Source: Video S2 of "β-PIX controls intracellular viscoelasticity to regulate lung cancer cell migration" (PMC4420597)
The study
The authors work with H1299 cells, a human non-small cell lung adenocarcinoma line isolated from a lymph node metastasis. They ask what β-PIX, an exchange factor (GEF) for Rac1 and Cdc42 found in focal adhesions, does in adhesion, actin organisation, cell mechanics and movement, and compare this with blocking myosin II ATPase by blebbistatin.

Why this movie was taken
It is the random migration assay. Three labelled panels, left to right: non-silencing + control (DMSO); non-silencing + blebbistatin (50 µM, 2 h treatment); β-PIX-silencing (stable shRNA) + control. Cells were on fibronectin and plated 16 h before filming. The images are greyscale with no fluorescent marker described; 10X objective, one frame every 5 min for 180 min. Printed clock is h:min, 0:00 to 3:00. The bar length is not given for the movie; the matching figure uses 50 µm.

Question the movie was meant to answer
Does silencing β-PIX or inhibiting myosin II ATPase alter how far, how fast and how straight the cells move, and if so, how?

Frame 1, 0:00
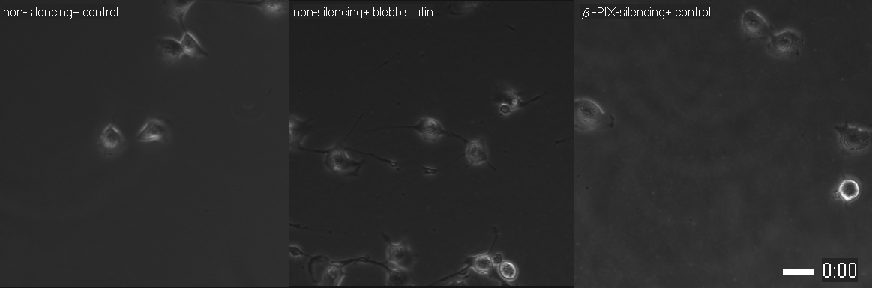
H1299 lung carcinoma cells crawl singly on fibronectin by coupling two machines. Rac1 and Cdc42 drive actin polymerisation that pushes the front forward over new integrin adhesions, while myosin II pulls on actin to move the cell body and detach the rear. β-PIX, sitting in focal adhesions, activates both GTPases and so could link adhesion turnover to protrusion. The experiment weakens each side separately, by silencing β-PIX or by blocking myosin II ATPase.

After 16 h on fibronectin, most cells have attached and spread, and the treatments already differ in shape. Control cells are compact and asymmetric: one is a fan with a thin, faint margin around one side and a straight, bright edge opposite, a shape that suggests polarity, though only movement will show which side leads. Blebbistatin-treated cells keep rounded bodies but trail long, thin, sometimes branched processes, as expected if protrusion continues while the contractility needed to retract tails is lost. β-PIX-silenced cells are mostly broad ovals without long tails, perhaps less clearly polarised. One is round and strongly refractile, so it is barely spread: either entering mitosis or poorly attached. With so few cells, and no motion yet, speed and persistence remain open.

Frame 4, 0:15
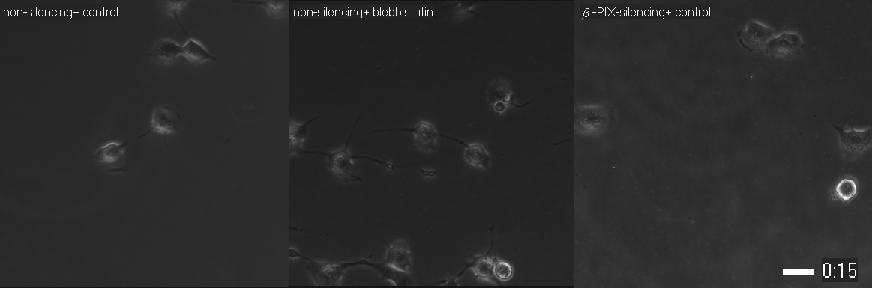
The control cells are now polarised and crawling. The fan-shaped cell moves toward its faint, thin margin and away from its straight, bright edge, confirming that the thin margin leads, probably as an actin-driven lamellipodium. Its neighbour moves the opposite way, and each body shifts by roughly half its width or more. As they part, the fan-shaped cell leaves a thin tail pointing back toward its neighbour, lengthening steadily over these 15 min. The rear adhesions there have evidently not yet let go, so even with myosin II active, release can lag behind the front.

In blebbistatin, cells still shift modestly, but their long processes largely persist, consistent with poor rear retraction. β-PIX-silenced cells are not frozen: in the upper pair, one cell forms a dark, shifting margin while its body draws closer to its partner. Some protrusion and body movement therefore survive silencing, perhaps through residual β-PIX or other Rac1/Cdc42 GEFs. The refractile cell stays round, so its state remains unresolved.

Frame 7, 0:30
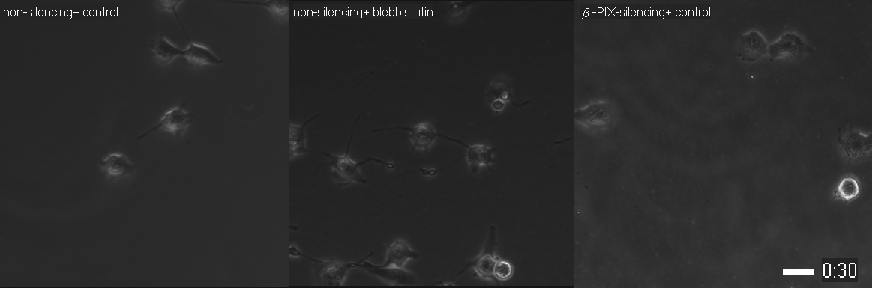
The control cells keep parting, and they now show two ways of handling the rear. The cell farther from the touching pair loses most of its trailing process by 0:20, while its body keeps an even pace toward the side where a dark leading margin had formed. The rear therefore lets go during continuous travel, probably by myosin II pulling on weakened adhesions. Its neighbour also advances steadily, but its tail tip stays fixed, so the tail lengthens because the body moves away from a persistent anchor, and not because the tail itself grows.

Blebbistatin-treated cells move little and keep most long processes, although one outer process lets go at its tip by 0:20 and shortens with a bend. Some rear release is thus still possible.

The β-PIX-silenced pair is unequal. The left cell forms dark margins that vanish within about 5 min, yet its body travels about 0.4 of a width in these 15 min, as far as the two parting controls, while its partner hardly moves. Short-lived protrusions can therefore still support travel. The left cell swings round its partner, and their contact narrows, so its earlier approach was not sustained. The refractile cell remains round.

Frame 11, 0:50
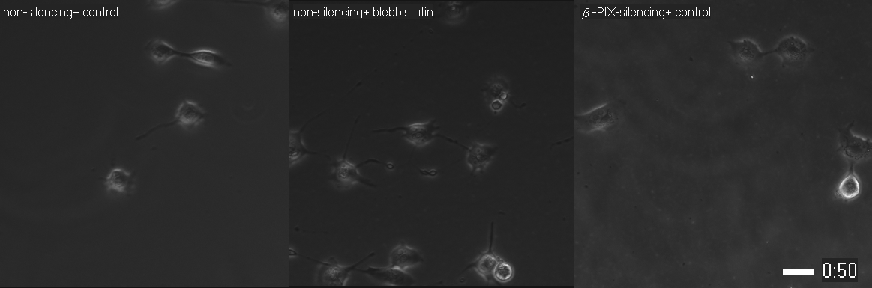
The control cells keep crawling by advancing the front faster than they release the rear. The tailed cell moves steadily on while its tail tip stays anchored. The tail bends from about 0:40, so it is probably not under strong tension, which may be why it persists. Its former partner moves away from a bright, arched rear toward a faint, thin margin, slowing in the last 5 min. In the upper pair the cells draw apart and their contact stretches into a thin bridge; one narrows into a spindle, probably shaped by pulling between its two ends.

One blebbistatin-treated cell flattens from round to spindle-shaped along its two persistent processes, changing shape with little net travel. A bridge between two of its neighbours thins to a faint strand by 0:50, so not every long connection holds.

The β-PIX-silenced pair also separates to a thread, each body moving about a fifth of a width, less than half as far as the two faster controls. From 0:35 a dark stalk links the refractile cell to its spread neighbour, and by 0:50 the refractile cell is drawn into a teardrop. This suggests adhesive pulling, although which cell made the stalk is unclear. Still undivided after 50 min, it looks less like a simple mitosis.

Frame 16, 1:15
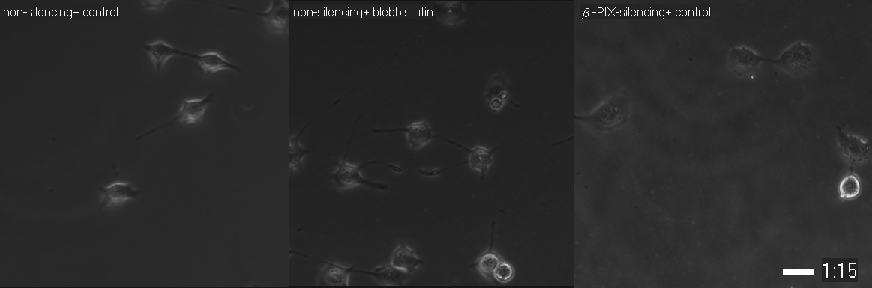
The lower control cell completes a full rear-retraction cycle. By 1:00 its back is stretched into a point with straight, bright sides, as if held at one last adhesion while the broad front spreads on. The point then blunts, and by 1:10 the rear is a shallow arc, leaving dark specks that may be adhesion remnants. This fits tension, probably from myosin II, overcoming a failing adhesion. The tailed cell barely travels, but by 1:10 it elongates and extends a new process opposite its tail. Its tail straightens with the tip still fixed, so tension has probably returned.

In blebbistatin, one cell grows a thick new process from a nearly stationary body, and the earlier spindle rounds up again: extension remains uncoupled from travel.

One β-PIX-silenced cell advances modestly, drawing out a tapered rear, so silencing still permits polarised movement. The pair's thread persists. The refractile cell relaxes from teardrop to round as its stalk thins, suggesting the pull has eased; it remains undivided.

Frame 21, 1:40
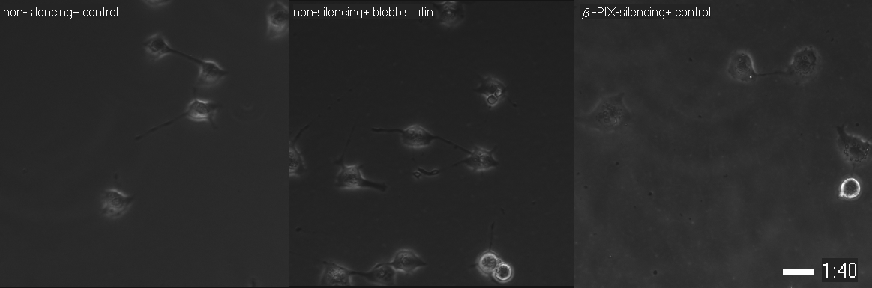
The control cells change direction by testing several sites of protrusion while their older attachments persist. The tailed cell's new process disappears by 1:25 and several short ones replace it, so that extension did not become a stable front. Its body still advances about a quarter of a width, and the tail, fixed at its tip, stays nearly straight. In the upper pair, one cell shortens its outer process and shifts sideways behind a faint, broad margin, lengthening the bridge. The lower cell loses its side extensions and rounds up by 1:30, then regains an arched edge; it advances a further quarter of a width but more slowly than in its first run.

In blebbistatin, the rounded cell becomes a spindle again by 1:30, its long processes intact. The cell with the thick new process, however, loses its older curved one: it breaks near its swollen tip by 1:20, and the stub withdraws to the body by about 1:35. The shed swelling comes to lie against the beaded process of another cell by 1:30. Thin processes can thus be lost and withdrawn with myosin II inhibited, by residual contractility, membrane tension or simple breakage.

The β-PIX-silenced pair moves farther apart, stretching its thread. The cell with the tapered rear loses the taper and broadens without advancing, probably relaxing its polarity after retraction. The refractile cell remains round and undivided.

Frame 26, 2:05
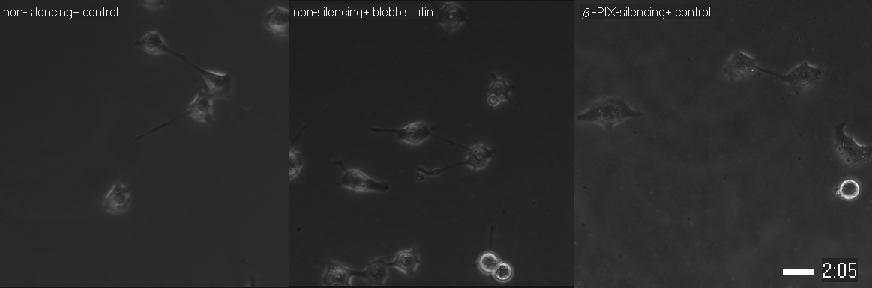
The control cells now steer into each other. One member of the upper pair moves toward the tailed cell, becoming triangular behind a straight, bright edge, while its bridge stays attached at the far end and keeps stretching. The tailed cell loses its elongated shape and extends toward this neighbour, and by 2:05 they meet. Its tail tip has not moved, so an old rear attachment does not stop a new front forming elsewhere. The lower cell shifts its arched edge to another side with little travel, so its polarity remains unsettled.

In blebbistatin, the cell with the thick process shifts its body about a fifth of a width into it. A long thin fibre behind it withdraws between 1:45 and 1:55 to a short forked stub. Front extension, body movement and rear withdrawal can therefore still occur together, though slowly.

The β-PIX-silenced pair's right cell travels over a third of a width, farther than any tracked control in this interval, while its partner stays put and their thread swings but holds. Other silenced cells polarise in place: the lone cell draws into a two-pointed spindle, and the refractile cell's neighbour forms a smooth concave edge between two points. Such an arc suggests contractile tension between adhesions, so contraction probably persists without normal β-PIX. The refractile cell remains undivided.

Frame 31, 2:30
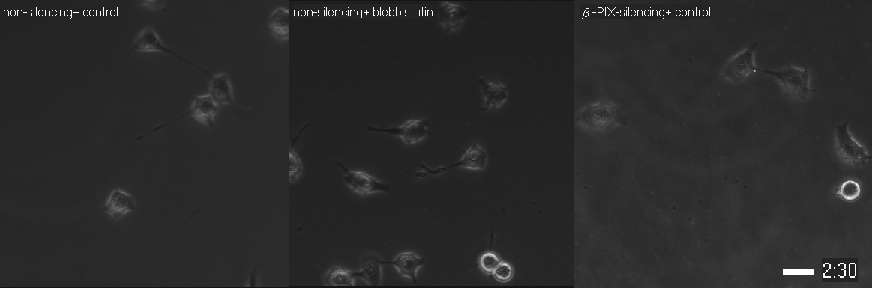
The control cells that met stay together instead of recoiling. They elongate side by side until about 2:20, then become compact, so contact probably suppresses or redirects their fronts. The tail tip remains fixed, and the bridge persists and lengthens as the cell at its far end moves away, which shows that old attachments outlast this contact. The lower cell still travels little.

In blebbistatin, the fine process linking the upper long-process cell to its right-hand neighbour parts between 2:15 and 2:20, leaving a stub on each cell that shortens by 2:30, while both cells' thicker processes remain. Stubs on both sides show that the link broke along its length rather than releasing from one cell; membrane or residual cortical tension could then shorten them.

The β-PIX-silenced pair reverses course: from about 2:10 the right cell moves back toward its partner and their thread shortens, perhaps pulled by tension within it. Its partner forms a new point and a concave edge between that point and the thread, again suggesting contraction between adhesions. The lone spindle loses both points by 2:15 and broadens, so that polarity was transient. The refractile cell remains undivided.

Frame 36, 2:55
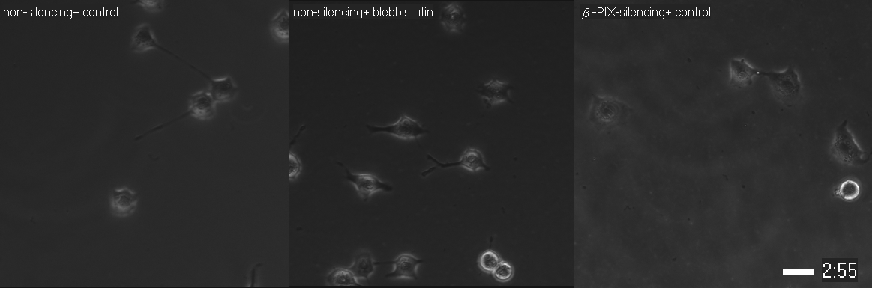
The control cells remain stalled after contact. One touching cell flattens against its partner around 2:40, then both are compact by 2:50. The tail tip and bridge still hold, and the lower cell rounds with little travel, so myosin activity alone does not guarantee continuous migration.

In blebbistatin, one cell's beaded process thickens into a smooth, bent arm while its body barely moves. What looks like a forming fork is this arm plus a separate body: the tip shed by another cell's process, which is clearly apart at 2:35 and then lengthens until it lies along the bend. The arm therefore need not have branched, and the fragment still changes shape without a cell body. The thin tail of a rounded-up cell shortens, another slow withdrawal. A further body shifts slightly along its process and tapers on the opposite side.

The β-PIX-silenced pair keeps closing, mainly because the right cell moves inward and spreads a faint margin. Its partner briefly holds a straight edge between two points, then loses the outer point by 2:50 and compacts. The shortening thread could reflect tension or simply the cells' approach. Retraction thus persists without normal β-PIX, but polarity is again short-lived. After almost three hours undivided, the refractile cell is unlikely to be in normal mitosis; arrest or poor attachment remains possible.

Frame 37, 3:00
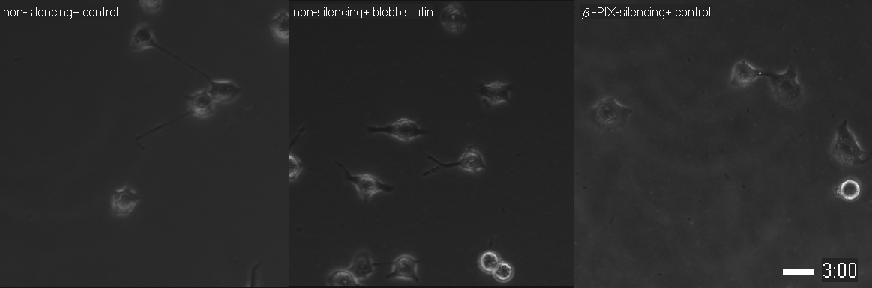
The cells end the movie much as they were five minutes ago, in states that differ mainly in how they link protrusion to release. In the control, one touching cell flattens beside its partner again without the two separating, and the bridge and long tail still trail behind them, so contact and old attachments probably both hold these cells back.

Blebbistatin-treated cells keep their thick processes over nearly stationary bodies, and a narrow gap still separates the shed fragment from the bent arm beside it. This fits slow rear retraction, although several thin processes did withdraw. In the β-PIX-silenced pair, the left cell now shifts slightly inward along the short thread, while the lone cell's outline becomes more angular. The refractile cell stays round and undivided.

Over three hours, the control cells made the fastest sustained runs before stalling. The silenced pair also made runs, the left cell's early one nearly matching the controls, whereas the other silenced cells protruded and retracted with little travel. With so few cells, some in contact, differences in speed or straightness need tracks from many more.

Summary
H1299 cells crawl by extending an actin-driven front, gripping fibronectin, and pulling or releasing the rear. β-PIX should affect the front and its adhesions through Rac1/Cdc42, and myosin II the contraction and release. Control cells polarised and separated from 0:00 to 0:30. The lower one stretched its rear, retracted it by 1:10, and nearly stopped after 1:40. Another travelled with its tail tip fixed, met a neighbour by 2:05, and the two stayed together to 3:00.

Blebbistatin-treated cells kept changing shape and extending processes, but their bodies mostly moved less. Their thicker processes persisted, while several thin ones broke or withdrew (0:20, 1:20 to 1:35, 1:45 to 1:55, 2:15 to 2:20), so release was slow rather than absent. β-PIX-silenced cells still protruded, retracted and formed arced edges. The lone cell and the refractile cell's neighbour travelled little, with transient polarity. The silenced pair, however, took turns to move: the left cell mainly until 0:50, as fast as controls at times, and the right cell mainly from 1:00 to 2:30. They parted to a thread by 0:50 and closed again after about 2:10.

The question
Partly. Net shifts from 0:00 to 3:00, in body widths, were about 1.8, 1.7, 1.6 and 0.9 for four control cells; 1.1, 0.7, 0.5 and 0.3 for four in blebbistatin; and 1.4, 1.1, 0.5 and 0.3 for four spread silenced cells, two of them at the field edge. Blebbistatin therefore appears to reduce distance and average speed. Slow rear release may contribute, but other work in fibroblasts found that blebbistatin, at a higher dose, also loosens lamellipodial attachment (PMC3396643), so a weaker front is possible too. Silencing shows a smaller, uneven reduction: its pair overlaps the controls, while other cells lag.

Straightness is unresolved. The lower control cell ran fairly directly until 1:40, but so did one silenced cell, while its partner curved and turned back (1:40 to 3:00). In cells that barely moved, straightness mostly reflects shape change. With few cells, contacts and edges, this movie cannot establish averages.

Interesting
First, the control tail tip stays fixed from 0:30 to 3:00 while its cell moves, stalls and forms new fronts. An unusually stable adhesion could outlast front turnover. The fixation is clear, the cause uncertain: in the paper's other movie, an H1299 cell's trailing fibres are rich in actin but show little paxillin, so the anchor need not be a large focal adhesion. Imaging paxillin and cutting the tail with a laser would test adhesion and tension.

Second, in blebbistatin, a swollen process tip breaks from its cell by 1:20 and reaches another cell's process by 1:30. It is separate at 2:35, then lengthens beside the bend of that process, so that the two look like one fork. The origin is clear; fusion is not, since a narrow gap remains at 3:00. Such a fragment might keep enough actin to change shape by itself, or be pulled along a fine strand. Membrane labels of two colours and an actin label would tell.

Third, the two silenced cells travel in a similar direction while joined by a thread, but mostly at different times. The tether might coordinate them, or they may share a cue by chance. Stage drift is unlikely because the refractile cell stays put. My confidence in coupling is low; severing threads and comparing tracks of tethered and single cells would test it.

